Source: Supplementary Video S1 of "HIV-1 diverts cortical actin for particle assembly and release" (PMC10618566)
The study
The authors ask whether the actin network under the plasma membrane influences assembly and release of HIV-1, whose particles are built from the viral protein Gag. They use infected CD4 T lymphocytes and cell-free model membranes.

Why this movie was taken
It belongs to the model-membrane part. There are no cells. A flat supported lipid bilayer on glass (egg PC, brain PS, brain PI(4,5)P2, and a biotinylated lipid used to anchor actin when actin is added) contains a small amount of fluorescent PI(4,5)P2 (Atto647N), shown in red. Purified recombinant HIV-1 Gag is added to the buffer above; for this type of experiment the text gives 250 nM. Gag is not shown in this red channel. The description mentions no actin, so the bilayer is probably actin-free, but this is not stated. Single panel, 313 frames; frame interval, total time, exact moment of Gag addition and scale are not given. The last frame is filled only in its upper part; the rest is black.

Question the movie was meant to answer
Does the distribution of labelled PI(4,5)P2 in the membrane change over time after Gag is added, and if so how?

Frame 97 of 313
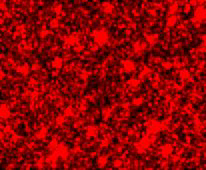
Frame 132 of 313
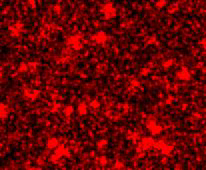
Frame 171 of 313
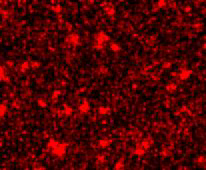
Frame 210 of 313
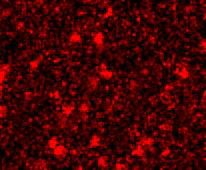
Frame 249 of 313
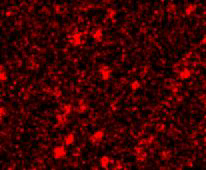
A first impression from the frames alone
Labelled PI(4,5)P2 signal falls across the membrane only once Gag assembles, by more than the visible clusters can account for. Shown: the lipid signal is nearly flat for about 70 frames apart from the brief dips, then falls steadily from about frame 72 to roughly a third of its start (per the notes), as clusters form. Gag spots in the companion channel stay sharp, which argues against defocus. Known: in other work Gag assembly on supported bilayers quenched a differently labelled PI(4,5)P2 (PMC5180241). Inference: plain bleaching should have begun at frame 1. Gag may quench the dye, or may slow lipid exchange so that bleached lipid is no longer replaced from outside the field. The second idea predicts that early stability came from diffusive refill. It would mean that Gag too finely spread to resolve changes lipid mobility everywhere, not just in clusters.

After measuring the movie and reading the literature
Lipid glow fades everywhere once Gag arrives
In one recording without a Gag-free control, a fluorescent membrane lipid stays equally bright for about 70 frames and then loses about 70% of its signal in every part of the field as HIV Gag arrives, far more than visibly gathers in clusters, and the movie cannot tell whether Gag dims the dye or stops bleached lipid from being replaced.

The key controls do not exist: no Gag-free bilayer, no second recording, no neutral lipid, no laser log, frame interval or scan size. The two companion movies are other channels of this same recording.

Within it, the observation holds. In 29 of 29 tiles the labelled PI(4,5)P2 was still within 4% of its start just before frame 70 and ended at 26-33%. The early background slope is zero within error. Lipid loss and Gag arrival begin within a few frames of each other. Noise at matched brightness is unchanged, so this is not a contrast or gain change. Clusters stay sharp and total Gag stays steady while red still falls. Lipid signal gathered above background explains about 3% of the late loss; early cluster values are clipped and are minima.

The cause is not settled. Quenching has the closest precedent: in 2016 the same group reported that Gag assembly lowers TopFluor-PIP2 fluorescence on supported bilayers and reduces its recovery after bleaching (PMC5180241). Related self-quenching is known in liposomes (PMC8262684). Against it here, dye is sparse and Gag amount alone does not give the best fit.

The first reader's other idea, that Gag stops replacement of bleached lipid, I first thought excluded. It is not. If only the displayed field was scanned, the model predicts edges about twice as bright as the centre, and they are equal. But if the movie is a crop of a much larger scan and lipid drag rises with Gag, the model follows the whole curve (rms 0.014), with a rim of 1.017, too small to see. It needs very fast early exchange per frame, and fails if mobility falls in proportion to Gag or over ten or more frames.

Clusters and background fade similarly: over frames 181-310 the median of 15 clusters kept 0.80 of red per Gag, background 0.77. Single clusters scatter, 6 below and 9 above background. This disfavours bleaching of trapped lipid alone, and fits a shared pool, but also a red-only instrument drift.

The source paper's bilayer text, Fig. 5 and Supplementary Figs 8-10 report diffusion, binding and cluster density, not this time course. New here is only a two-colour example with another dye. Practical point: threshold-based cluster counts from such movies face a background that falls more than threefold. Verdict: observation confirmed, mechanism undecided, a new case of a known kind.

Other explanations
1. Gag slows lipid exchange, so bleached lipid is no longer replaced (about 30%; not excluded). For: if the scan extended 450 px beyond the displayed field and 1/diffusion rises linearly with measured Gag, the time course is matched as well as any curve (rms 0.014); the rim is then only 1.017. Gag reduces PIP2 FRAP recovery, and equal fading of clusters and background fits one exchanging, bleaching pool. Against: if the scan equals the field, the model matches the time course (rms 0.015) but predicts an edge/centre of 2.15; measured 0.98, 95% 0.94-1.03. With a 150 px margin the rim is 1.07-1.10. If diffusion falls in proportion to Gag, or over 10-30 frames, it fits badly (rms 0.06-0.20). The good fits use early diffusion of 1e5-1e6 px2/frame, which looks too fast for any likely pixel size and interval, but both are unknown.
2. Gag-trapped lipid alone bleaches: disfavoured. It predicts clusters fade faster; only 6 of 15 fell faster than background, 9 of 15 slower.
3. An acquisition change near frame 70 (interval, red laser drift, red-only focus): about 10%. It fits clusters and background fading together but must coincide with Gag by chance.
4. Loss or extraction of labelled lipid, or dark nanoclusters: about 15%, not separable.
5. Plain bleaching from frame 1: rejected as sole cause.
6. Transfer into visible clusters: about 3% of the late loss unless the dye there is dark.

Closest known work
PMC5180241 (opened; its figures not viewed), same group: on supported bilayers full-length Gag lowers TopFluor-PIP2 fluorescence over time and with dose, MA and PH-EFA6 do not, and PIP2 FRAP recovery falls while diIC18 recovery does not. Same: Gag-triggered loss of labelled-PIP2 signal, and reduced PIP2 mobility. Differs: another dye, two-photon imaging, mean intensity. Left as new: an Atto647N two-colour recording in which background and visible clusters can be measured separately.
PMC8262684 (opened, passages): multimerising Gag fragments self-quench labelled PIP2 in liposomes, MA alone does not; bulk, not spatial.
PMC5495570, PMC11429625, PMC4946900: abstract openings only, not the same measurement.

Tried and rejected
My own first rejection of the refill idea (simulations) was too strong: wider grids found settings that fit without a measurable rim. Contrast or gain change: rejected by matched noise. Splice near frame 72: no sign. S3 as a replicate: same recording. Frozen background texture: red lag-1 correlation 0.02-0.07 before and 0.10-0.13 after, uninformative; the same test sees green clusters at 0.70-0.85. Depletion halo: none marked. Bleach rate proportional to background Gag without refill: rms 0.13-0.15. Edge/centre already differed slightly before Gag (1.02, 1.003-1.036, frames 59-69), so the edge test has about that accuracy. A check returned nothing.

